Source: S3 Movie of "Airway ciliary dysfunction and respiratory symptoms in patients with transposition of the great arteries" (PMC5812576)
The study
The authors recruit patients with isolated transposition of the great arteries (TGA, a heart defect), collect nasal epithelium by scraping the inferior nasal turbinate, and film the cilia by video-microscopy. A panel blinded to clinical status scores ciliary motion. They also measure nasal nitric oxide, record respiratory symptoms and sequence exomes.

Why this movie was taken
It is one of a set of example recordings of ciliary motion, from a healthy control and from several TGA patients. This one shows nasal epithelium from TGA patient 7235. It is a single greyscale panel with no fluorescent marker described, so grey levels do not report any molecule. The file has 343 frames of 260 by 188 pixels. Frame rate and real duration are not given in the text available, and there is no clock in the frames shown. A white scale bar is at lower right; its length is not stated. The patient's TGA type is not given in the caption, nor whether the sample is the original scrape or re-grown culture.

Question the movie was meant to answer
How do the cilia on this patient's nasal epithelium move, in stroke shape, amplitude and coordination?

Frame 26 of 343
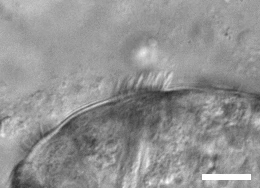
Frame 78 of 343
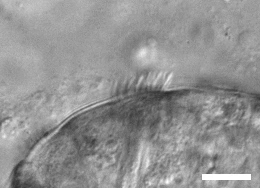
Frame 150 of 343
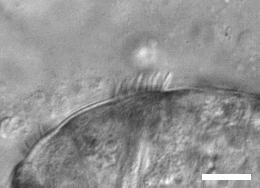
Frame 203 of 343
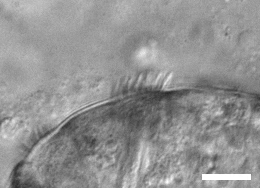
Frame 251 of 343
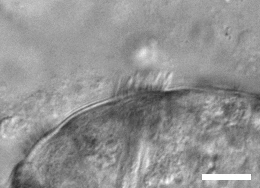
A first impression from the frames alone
Flank-end cilia slip past a steady edge cilium, then rejoin its order. The edge cilium turns about every 25 frames throughout. The flank-end cilia trail it early, lead it by two or three frames near frame 150, turn about every 22 frames and cross one another until about frame 230, then trail again and slowly regain ground. Periods of about 25.2 and 22 to 23 frames would give a full slip roughly every 180 to 260 frames, which fits one observed slip (inference). If the later interval is truly nearer 24 to 25 frames, this is intermittent entrainment with phase slips and not simple free drift. That would place this short tuft near a synchronisation threshold, which bears directly on coordination scoring. Two overlapping cells seen together is the main alternative.

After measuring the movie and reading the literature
Two cilia groups beat at different steady speeds
In one tuft from this patient, a low group of cilia at one end beats about 12% faster than the edge cilium and drifts steadily out of step, about 1.4 beats over the movie, with no sign of catching and losing step.

The question was whether the flank-end cilia of this tuft are caught intermittently by their neighbours' rhythm, slipping and rejoining, or simply beat at their own pace. Everything here rests on one tuft in one movie of this patient. Two decisive tests could not be run: a focal series or membrane label to place cell boundaries, and a viscosity change to alter coupling.

The edge cilium is a good clock: 14 turns at 25.22 frames with sub-frame scatter. Image drift and repeated frames are absent, and codec jumps every 24 frames match neither period.

Low on the flank lies a compact patch with its own period. Fifteen dark passages fall 22.55 frames apart, and two further trains agree. Against the edge cilium this group gains about 1.4 cycles in all three sub-regions. The ramp is straight to 0.03-0.04 cycle, with modulation ratios of 0.04, 0.17 and 0.19, none significant. Simulated near-threshold coupling would have given at least 0.82. Weak coupling, up to roughly 0.3 of the detuning, remains possible. The reader's own refutation, a linear phase difference with no plateau, is therefore essentially met.

The reported lead, lag and recovery is real but belongs to a blurred signal further left. It never slips, and the sum of two steady tones reproduces it. The crossing shafts are the two groups seen over one another.

Some measurements do not fit two perfect clocks. One base region wobbles near frames 185-225. A mid-tuft shaft wanders about 0.3 beat and returns, and overlap does not explain that. It may be ordinary jitter inside the slower group or weak pulling; neither was tested.

Two neighbouring cells are the likeliest anatomy, as the reader's alternative proposed, but no boundary is visible.

Of five other movies opened, one repeats the pattern: in S6A, from a patient scored normal, one part of a tuft drifts about 1.8 beats against another. Drift is therefore not specific to this patient or to abnormal motion. The healthy control has only about five beats and cannot test it.

The source paper shows this movie for incomplete stroke but scores the patient asynchronous as well. No figure or supplement read gives phases or local frequencies. Local frequency patches are known in zebrafish nose, and linear drift of weakly coupled flagella in Volvox. The result is ordinary frequency mismatch.

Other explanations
1. Intermittent entrainment near threshold (first reader). For: far-flank lag wanders and returns; one base ROI has a brief flat then steep stretch at frames 185-225; a mid-tuft shaft wanders 0.3 cycle and returns. Against: 3 of 3 pulse trains are linear, with modulation ratios of 0.19 or less; near-threshold simulations give at least 0.82. 6% for the fast group.
2. Weak coupling that modulates the 25.2-frame cilia without slips. For: the mid-tuft wander is not explained by optical overlap. Against: the far-flank wander is reproduced by adding two tones, with one shared spatial pattern (coherence 0.91), although pulling could look alike. Not excluded; 25%, compatible with the best explanation.
3. Two sub-groups on one cell. No boundary visible; 25%.
4. Different cilia entering focus around frame 230. The pulse train is continuous for 15 beats; 3%.
5. Compression artefact. Jumps every 24 frames, whole-frame; under 1%.

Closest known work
PMC9940908 (passages opened; zebrafish nose) is nearest: beat frequency forms stable local patches, cilia on one cell beat at similar frequency, and heterogeneity limits synchrony to a local scale. Same: compact groups with distinct steady frequencies. Left as new: only the measured phase ramp in one human patient tuft.
PMC4113993 (passages opened; Volvox): pairs with 8.2% detuning drift about linearly when far apart, show synchrony with slips at intermediate spacing, and lock when close. Same diagnostic and regime; differs in using isolated cells at controlled spacing.
PMC6467870 (abstract in search only): beat frequency and coordination in cystic fibrosis airway cells.
PMC5812576 (source, opened): scores the patient asynchronous, unquantified.

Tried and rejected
Single-frequency phase on 6-px strips gave false lead-then-trail curves because strips mix both groups. Contour tracking at the flank found no slip but follows the far-flank feature; its h = 12 track has spurious jumps. Sideband symmetry (6.2e6 at 22.7 frames, 4.4e6 at 28.3) is not decisive, because the Hann lobe of the 25.2-frame peak leaks into the mirror; the fit residual at 28.5 is small for the far flank (0.03) but not for the base or x 126-132 (0.21-0.26). Block period maps were too noisy for S2, S4 and S5. My first coupling bound (0.2) rested on one train; with all three it is about 0.4.

